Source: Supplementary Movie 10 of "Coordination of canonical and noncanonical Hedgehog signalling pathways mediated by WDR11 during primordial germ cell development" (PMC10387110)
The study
The authors ask what the gene Wdr11 does in mouse primordial germ cells (PGCs, the precursors of eggs and sperm) and in the somatic cells around them, and how this relates to Hedgehog signalling. One method is co-culture: cells from E10.5 genital ridges are plated on a layer of NIH3T3 mouse fibroblasts (feeders) treated with mitomycin C so that they do not divide.

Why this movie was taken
It is one of four conditions (wild-type or Wdr11-knockout feeder, each with solvent or with the Hedgehog ligand Shh-N). Here wild-type StellaGFP genital ridge cells are on a Wdr11-knockout feeder with the solvent only (DMF, dimethylformamide). Green is GFP driven by the Stella promoter, which marks PGCs. The grey image appears to be transmitted light, showing the cell layer. Single panel, 59 frames. The methods give one frame every 15 min for 10 h, but the figure legend says 16 h, so the exact duration is unsure. No clock or scale bar is visible.

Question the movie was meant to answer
How does a wild-type PGC behave and move over time on this feeder without added ligand?

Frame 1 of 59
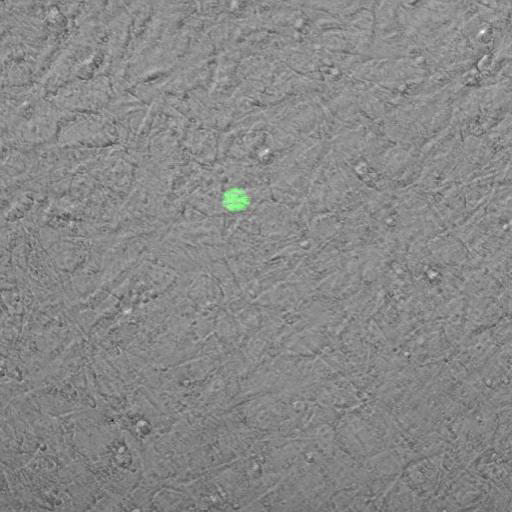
A single wild-type primordial germ cell sits on a confluent sheet of Wdr11-knockout fibroblasts, and at this moment it is rounded and unpolarised. The Stella-GFP reporter, which identifies it as a germ cell, fills a compact, nearly circular body with no visible leading protrusion or trailing tail. That shape fits a cell that is weakly attached or pausing, though thin blebs or filopodia could go unseen at this resolution, and one frame cannot show whether it is moving.

In the embryo, PGCs reach the genital ridges around E10.5 by crawling individually, and somatic neighbours supply survival and guidance cues such as KIT ligand and CXCL12. The feeder stands in for those neighbours: its flattened, elongated, overlapping cells give the germ cell a surface to crawl over and probably secreted factors too. Mitomycin C stops them dividing, so the layer should not be renewed by growth.

From other work, WDR11 supports primary cilium formation and Hedgehog signal transduction, so these fibroblasts may respond poorly to Hedgehog. With solvent alone and no added Shh-N, the movie tests how an intact PGC behaves on a mutant somatic layer at baseline. Only comparison with the other conditions can assign any effect to Wdr11 or ligand.

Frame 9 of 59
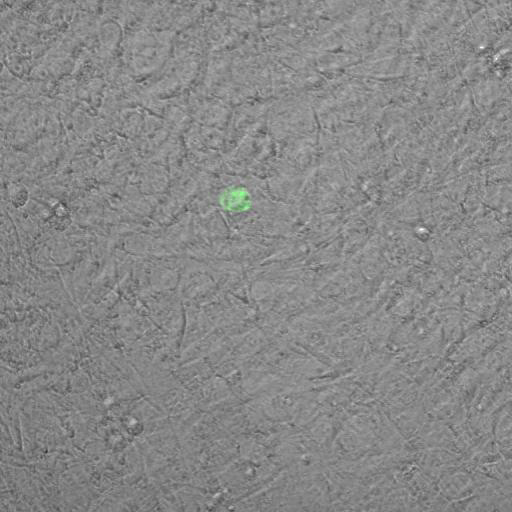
The germ cell stays at its original site through this interval, at least as sampled, but it begins to change shape and probably spreads slightly on the fibroblasts. Its outline stays compact through most of these frames, then becomes broader and more asymmetric in the last few, with no sustained protrusion or net crawling. Cortical actomyosin tension keeps a cell round; locally relaxing it, or forming new adhesions, could let the body flatten. Such a change could precede migration, but shape alone does not establish polarity.

The GFP signal also becomes dimmer and patchier. Flattening would thin the cytoplasm and organelles could exclude GFP, but focus drift or bleaching could also contribute, so this is not evidence that the Stella promoter is less active.

The feeder remains dynamic: fibroblast borders rearrange and a prominent outline near the germ cell fades. Mitomycin C blocks proliferation, not cytoskeletal activity, so the germ cell holds position on a shifting substrate, making simple loose floating less likely.

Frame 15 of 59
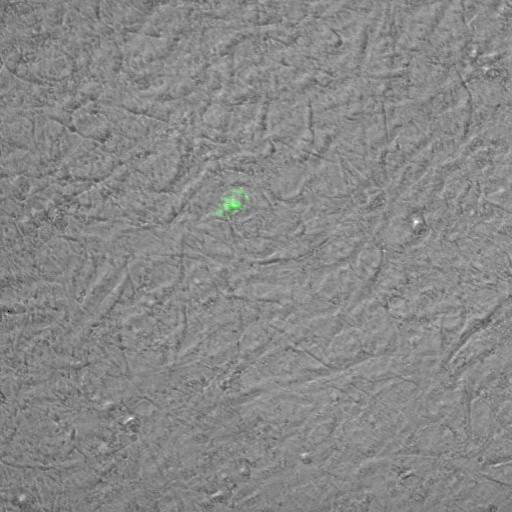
The germ cell now breaks its symmetry: it elongates and extends a tapered process from one side while its body stays almost in place. The cell first rounds up again by frame 11, so the spreading noted earlier was a reversible fluctuation. It is oval at frame 12, starts to draw out one corner at frame 13, already carries a pointed, Stella-GFP-positive extension at frame 14, and is longest at frame 15, about 1.7 times as long as wide. Polarity therefore builds over about three sampling intervals instead of appearing at once.

Probably actin assembly, or pressure-driven flow of cytoplasm through a weakened cortex, pushes the process out while adhesion holds the body. At frame 15 the strongest GFP lies in the body near the base of the process, and the opposite end is fainter, perhaps because cytoplasm has shifted or that end has thinned. With so little displacement, the process could be a leading protrusion or a stretched attachment; only later movement can distinguish them. In the embryo, migrating mouse PGCs also extend long protrusions before they move (PMC12409985). The mutant feeder does not prevent this wild-type cell from changing shape without added ligand.

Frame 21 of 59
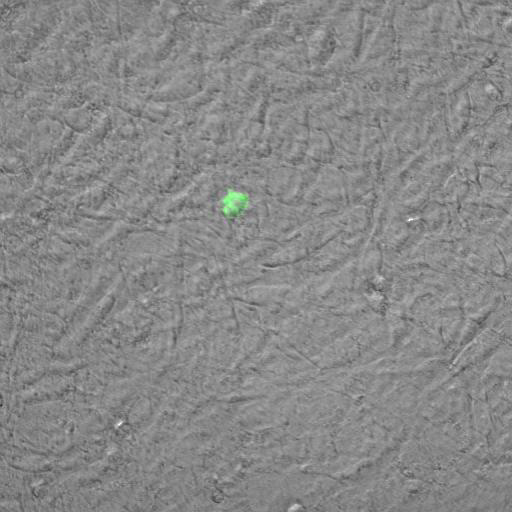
The germ cell retracts its process and then repeats the move, cycling between a rounded and an extended state without leaving its site. The extension from frame 15 is gone by frame 16; the cell stays mostly round, pushes a pointed process out on the same side by frame 19, and is compact again by frame 21, with only short bumps on its edge. So the earlier polarisation did not start migration: each process lasts only about one or two sampling intervals, and the body does not follow it.

Probably, protrusion outpaces stable adhesion, so cortical actomyosin contraction pulls the process back before it can gain traction. Its return on the same side hints at a lingering polarity or a local feeder contact, though two events could coincide by chance. The cell could also be probing its surroundings.

The Stella-GFP signal is brighter now that the cell is compact, which supports thickness or focus, rather than lasting bleaching or promoter loss, as the cause of the earlier dimming.

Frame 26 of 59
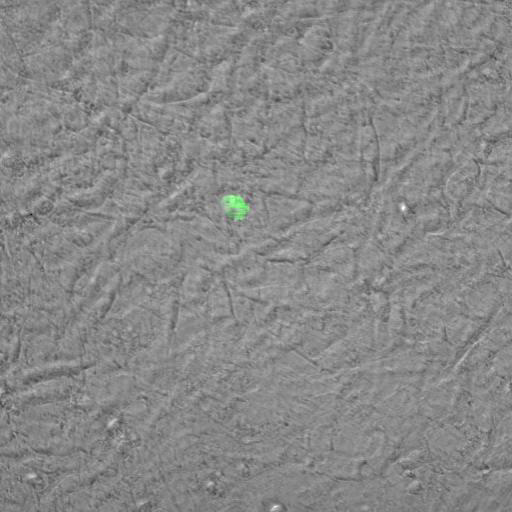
The germ cell goes through another round of shape change, now along a different axis, and makes only a short lurch. It becomes uneven in outline by frame 23, lengthens at a steep angle to the earlier processes in frames 24 and 25, with a short point at one end, and is a smoother oval by frame 26. Relative to the fibroblasts around it, the body moves by about a quarter of its own width toward the pointed end at frame 24 and then slips part of the way back, so this protrusion gains a little traction but does not become crawling.

The front that returned to the same side at frames 15 and 19 is therefore not fixed. Probably contractile tension relaxes at a new place on the cortex and then recovers, without adhesions strong enough to hold the body forward.

The Stella-GFP signal dims at frames 22 and 23, while the cell is still about as wide as long, and is bright again from frame 24, while it is stretched. That order does not fit thinning by elongation; a small move through the focal plane is more likely, and the quick recovery excludes bleaching or promoter loss. Repeated reshaping argues that the cell is alive and mechanically active. Fibroblast borders beside it keep shifting, so passive deformation by the feeder could contribute.

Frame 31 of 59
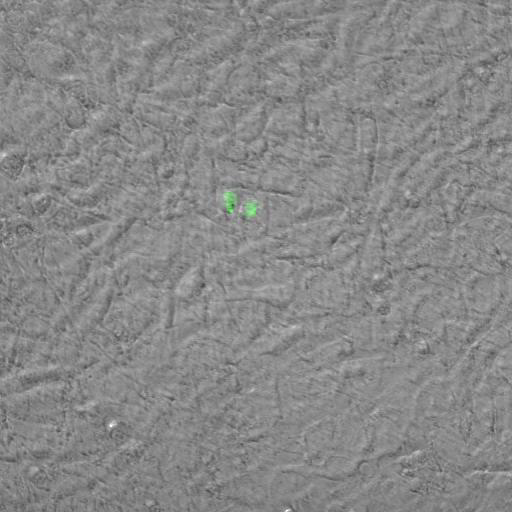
The germ cell pulls apart into two Stella-GFP bodies, which could be division or one cell stretched into two lobes. It stays compact through frame 29, narrows at its middle by frame 30 with two lobes still joined by a dim neck, and by frame 31 shows two bodies of nearly equal area with no detectable GFP between them.

A round cell that splits into equal halves within about two sampling intervals fits cytokinesis: an actomyosin ring tightens between the segregated chromosomes and pinches the cell in two. The oval shape at frame 26 and the rounder cell of frames 27 to 29 could then be mitotic rounding, though no chromosomes or spindle are labelled. Mitomycin C was used on the feeder, so the germ cell can still cycle, and in the embryo PGCs proliferate at this stage.

Two features leave stretching open. The bodies part along the axis on which the cell had already lengthened at frames 24 and 25. Together they cover about a tenth less area than the parent, whereas two rounded daughters of half its volume should cover about a quarter more, unless part of them lies out of the focal plane. Two overlapping cells separating, or apoptotic fragmentation, is less likely but not excluded; whether the bodies survive and stay apart will help decide. They part around the site the cell occupied, so this is separation rather than clear migration.

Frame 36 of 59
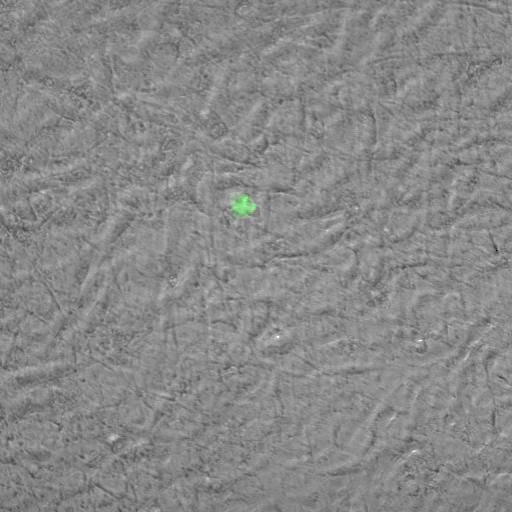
The two Stella-GFP bodies come back together, so the germ cell or its daughters re-form one compact unit close to the original site. They remain apart at frame 32, are almost touching by frame 33 with a dim GFP link between them, form one lobed, elongated mass through frames 34 and 35, and round up by frame 36. The rounded unit covers slightly less area than the cell did before it parted, and lies about a third of a cell width away, toward one of the two bodies.

One reading is a single cell that stretched: one lobe held its grip, the other let go, and cortical contraction gathered the cell toward the holding side, leaving a short step. A neck too thin or too far out of focus to show GFP would explain the gap at frames 31 and 32.

If the cell divided instead, the daughters re-adhered or one climbed over the other. In the embryo, PGCs carry E-cadherin at their mutual contacts as they coalesce (PMC12409985), and from about E10.5 incomplete cytokinesis leaves sister germ cells joined by bridges (PMC8249907), which could keep such a pair close. Cytokinesis that failed and regressed, leaving a binucleate cell, is a third possibility. Without a membrane or nuclear label these cannot be separated, but the return to one body of about the same size favours a single cell or failed division over two free daughters. Both bodies keep their GFP and rejoin, which argues against apoptotic fragmentation.

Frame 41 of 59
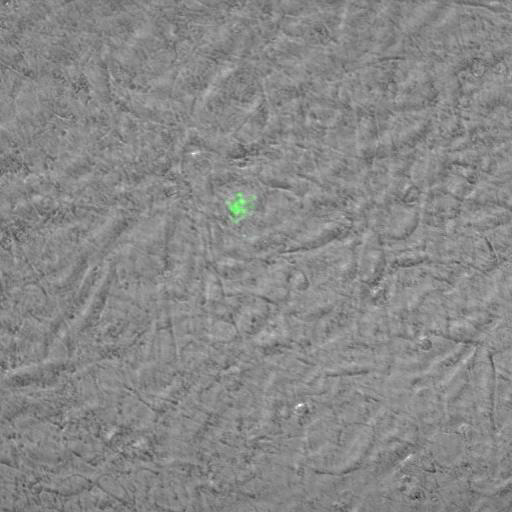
The germ cell, or tightly packed pair, makes one more short shift and then trades its smooth, compact form for an uneven edge with several short projections. It becomes oval by frame 37, when the body moves about another quarter of its width relative to the fibroblasts, so that it lies about half a cell width from where it was before it parted into two at frame 31. It then slips part of the way back. From frame 38 a small projection shows at one edge, and by frames 39 to 41 there are several on different sides. Unlike the single process of frame 15, these point in several directions. Probably actin-driven protrusions or blebs form at competing sites and no single front wins, so traction no longer adds up to movement.

The Stella-GFP signal looks patchy with fainter margins, as expected if the edges are thin, though the finest patches are near the limit of the recording. Early apoptotic blebbing could look similar, but the main body has not shrunk or broken up.

No second body separates again and the cell is no larger than before frame 31, which fits one cell somewhat better than two, although two closely adhering daughters remain possible.

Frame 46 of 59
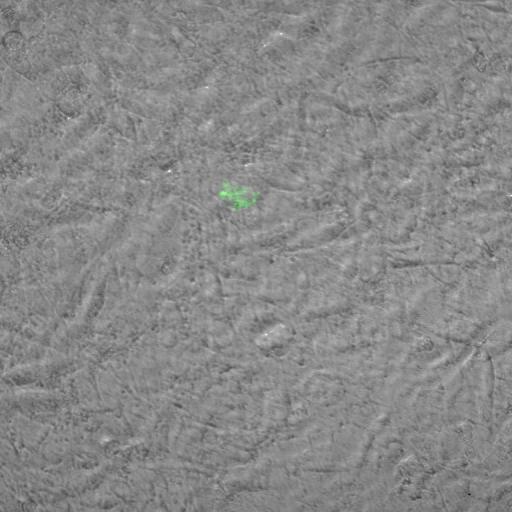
The germ cell, or tightly packed pair, lets one side win briefly, loses it, regains it, and then stretches in opposing directions. One of the short projections of frame 41 lengthens into a pointed process by frame 42 and is gone by frame 43. A blunt projection returns on about the same side at frame 44 and lengthens by frame 45, when the body is notched, and by frame 46 the cell is ragged and stretched, with extensions at both ends. This side therefore keeps some memory of its polarity for about an hour, until the opposite end also extends.

The body shifts by only about a quarter to a third of its width over these frames, so protrusive forces probably come to oppose each other, or adhesions at both ends hold the cell under tension. Either would favour stretching over crawling.

Stella-GFP becomes fainter and gapped at frame 46, yet the cell covers no more area than at frame 44; it is longer and narrower. Thinning alone would not then dim it this much in a thick optical section, so a change of height in the focal plane probably contributes. The clean outline at frame 43 makes the raggedness of frame 41 less likely to have been apoptotic blebbing; whether this broader deformation also reverses is still open. Two daughters pulling apart could look similar, but no clear separation is visible.

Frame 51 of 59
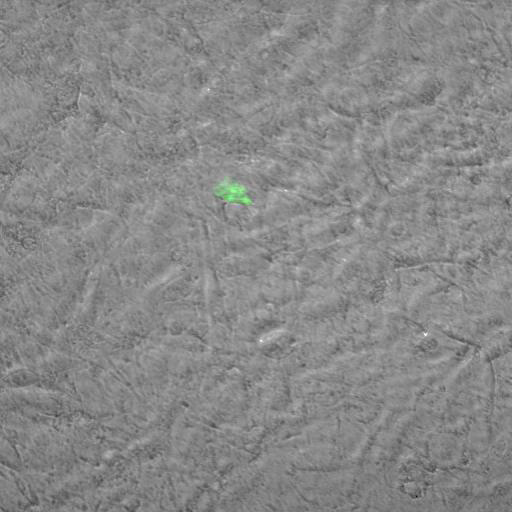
The germ cell, or tightly packed pair, pulls itself in from the two-ended spread of frame 46 and then polarises again along one axis. It is more compact by frame 47 and round by frame 48, so that deformation was also reversible, which favours cortical contraction in a living cell over progressive breakdown. A small projection appears by frame 49, and by frame 50 the body is stretched along that axis, with fainter Stella-GFP in the extended end. By frame 51 that side is broad and the opposite end tapered.

This sequence could be the start of a crawling step: cytoplasm flows into the new front while the rear stays attached and narrows. The cell's centre shifts toward the extended side, but by less than a cell width, so redistributed cytoplasm could explain it without true translocation.

A faint GFP spot beyond the opposite side at frame 49 is gone by frame 50; it may be a thin process or a shed fragment, and does not revive the division reading.

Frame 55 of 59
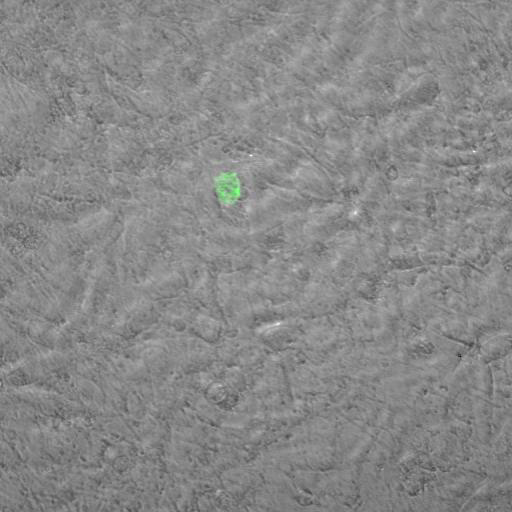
The germ cell, or tightly packed pair, gives up the polarised shape of frame 51 and becomes a compact oval again, having kept a small part of the step it began. The tapered end is already drawn in by frame 52. Relative to the fibroblasts around it, the body at frame 55 lies about a third of a cell width from its place at frame 48, on the side toward which it had extended. That fits one short cycle of extension and rear retraction, which then stops. Small Stella-GFP-positive projections appear on different sides, a faint one at frame 53 and a short one at the opposite end at frame 54, and both are gone by frame 55.

The front therefore does not persist. Probably each protrusion fails to gain firm adhesion, or the polarity signal decays or switches sides before cortical contraction can pull the body farther. Absence of a directional cue would look similar.

The oval now covers about a quarter to a third more area than the round cell of frame 48, with no loss of GFP, so the cell has probably flattened onto the feeder; growth, or two cells lying side by side, would look similar. One long fibroblast border nearby fades between frames 54 and 55 while another stays, so the feeder keeps remodelling locally and the germ cell is not swept along with that change.

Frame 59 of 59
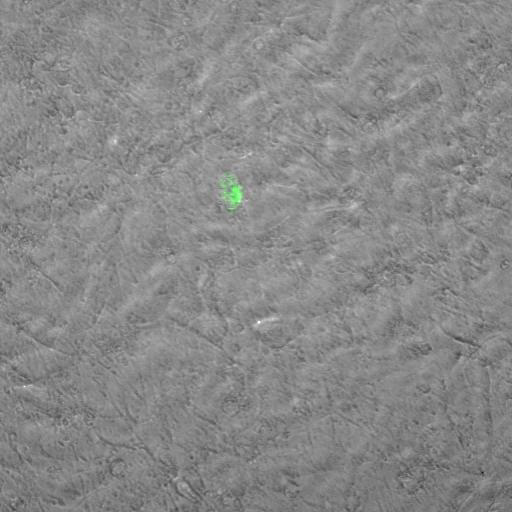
The germ cell, or tightly packed pair, ends the movie still switching its front from end to end rather than travelling. It pushes out a blunt, tapered process by frame 56 and withdraws it by frame 57, when a fainter extension appears at the opposite end. That end is drawn out to a point at frame 58 and is a broad, dim lobe by frame 59. The process at frame 56 points back against the short step just made, and the body returns by about a quarter of its width. This supports polarity that switches sides over simple loss of protrusive ability: probably protrusive activity collapses at one end and restarts at the other before traction builds.

Stella-GFP is now strongest in the body away from the dim lobe, as expected if that lobe is thin; a brighter cell overlapping a dimmer one would look similar, so the division question stays open.

Over the whole movie, this wild-type germ cell stays alive and mechanically active on the mutant feeder without added ligand, but its excursions stay within about one cell width and it ends roughly half a width from its start, measured against the fibroblasts, which themselves slide slowly. Its total GFP does not fall from start to end. Weak traction, strong anchorage or missing guidance could each explain the small displacement; one cell in one condition cannot attribute it to Wdr11 loss.

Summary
A primordial germ cell moves when actin-driven protrusion, adhesion and actomyosin contraction act along one persistent axis. This wild-type cell has the protrusive and contractile parts, but its polarity does not last. Times assume 15 min per frame (about 14.5 h in all) and are unsure. The cell starts round, draws out a tapered process by frame 15 (about 3.5 h), retracts it, and repeats this on the same side at frame 19 before rounding by frame 21 (5 h). At frames 24 and 25 (about 6 h) it lengthens along a different axis and lurches about a quarter of its width. At frames 31 and 32 (7.5 h) its Stella-GFP lies in two bodies, which rejoin by frame 36 (8.75 h) about a third of a cell width away, so division, failed cytokinesis and stretching all remain possible. It then makes competing projections, stretches in opposing directions at frame 46 (11.25 h), rounds up, polarises again at frames 50 and 51 (12.5 h) with a short step that is partly undone, and ends elongated, with a dim lobe at one end. In the last two hours it covers about a quarter more area than at the start, so it has probably flattened. The feeder's appearance keeps changing, probably through remodelling and some focus change.

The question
The movie answers the question for one cell. On this Wdr11-knockout feeder without added ligand, the germ cell changes shape repeatedly but travels little. In the image it stays within half a cell width of its starting point. The fibroblast sheet near it slides slowly, by up to about 0.9 of a cell width over the movie, and measured against that sheet the germ cell strays by at most about one cell width (frame 37) and ends about half a width from its start. The early feeder pattern changes fast, so this correction is approximate. Its path adds up to about 5 to 6 cell widths, so most of the motion cancels out.

In the paper's other movies of this set, single germ cells stray farther: about 1.8 cell widths on wild-type feeder with solvent, 3 to 4 on wild-type feeder with Shh-N, and about 1.2 and 2.1 for two cells on knockout feeder with Shh-N. The order fits a feeder that supports less movement without Wdr11, but with one or two cells per condition it cannot establish that. There is no scale bar or secure clock, so speed cannot be given.

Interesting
First, two Stella-GFP bodies appear at frame 31 and merge by frame 36. They part along the axis of the stretch at frames 24 and 25, together cover slightly less area than the parent, and re-form one body of about the same size, displaced toward one of them. This favours a stretched cell that recoiled, or cytokinesis that regressed, over two free daughters, but the gap without GFP for two frames keeps division open. I am confident of the two bodies and unsure of the cause. Membrane and histone reporters imaged every 2 min would separate these.

Second, fronts do not persist: two form on the same side (frames 15 and 19), one side re-forms a projection within about an hour (frames 42 to 45), and other fronts switch axis or end (frames 24, 46 and 56 to 59). Short steps of a quarter to a third of a cell width are made and mostly undone. Polarity may decay before traction builds, or guidance may be missing. I am moderately confident of the pattern, less so of the mechanism, since 15 min sampling misses fast events. F-actin and myosin reporters, traction imaging and a local CXCL12 or KIT ligand source would test it.

Third, Stella-GFP brightness fluctuates but shows no net loss. It tends to be lower when the cell is elongated or wide (frames 15 and 46), yet it also dims while the cell is round (frames 22, 23 and 27) and is bright while stretched (frames 24 and 25). Thinning explains only part of this; movement through the focal plane is as likely, and the lack of a trend argues against bleaching or promoter change. Z-stacks with a constitutive cytoplasmic marker would distinguish these.

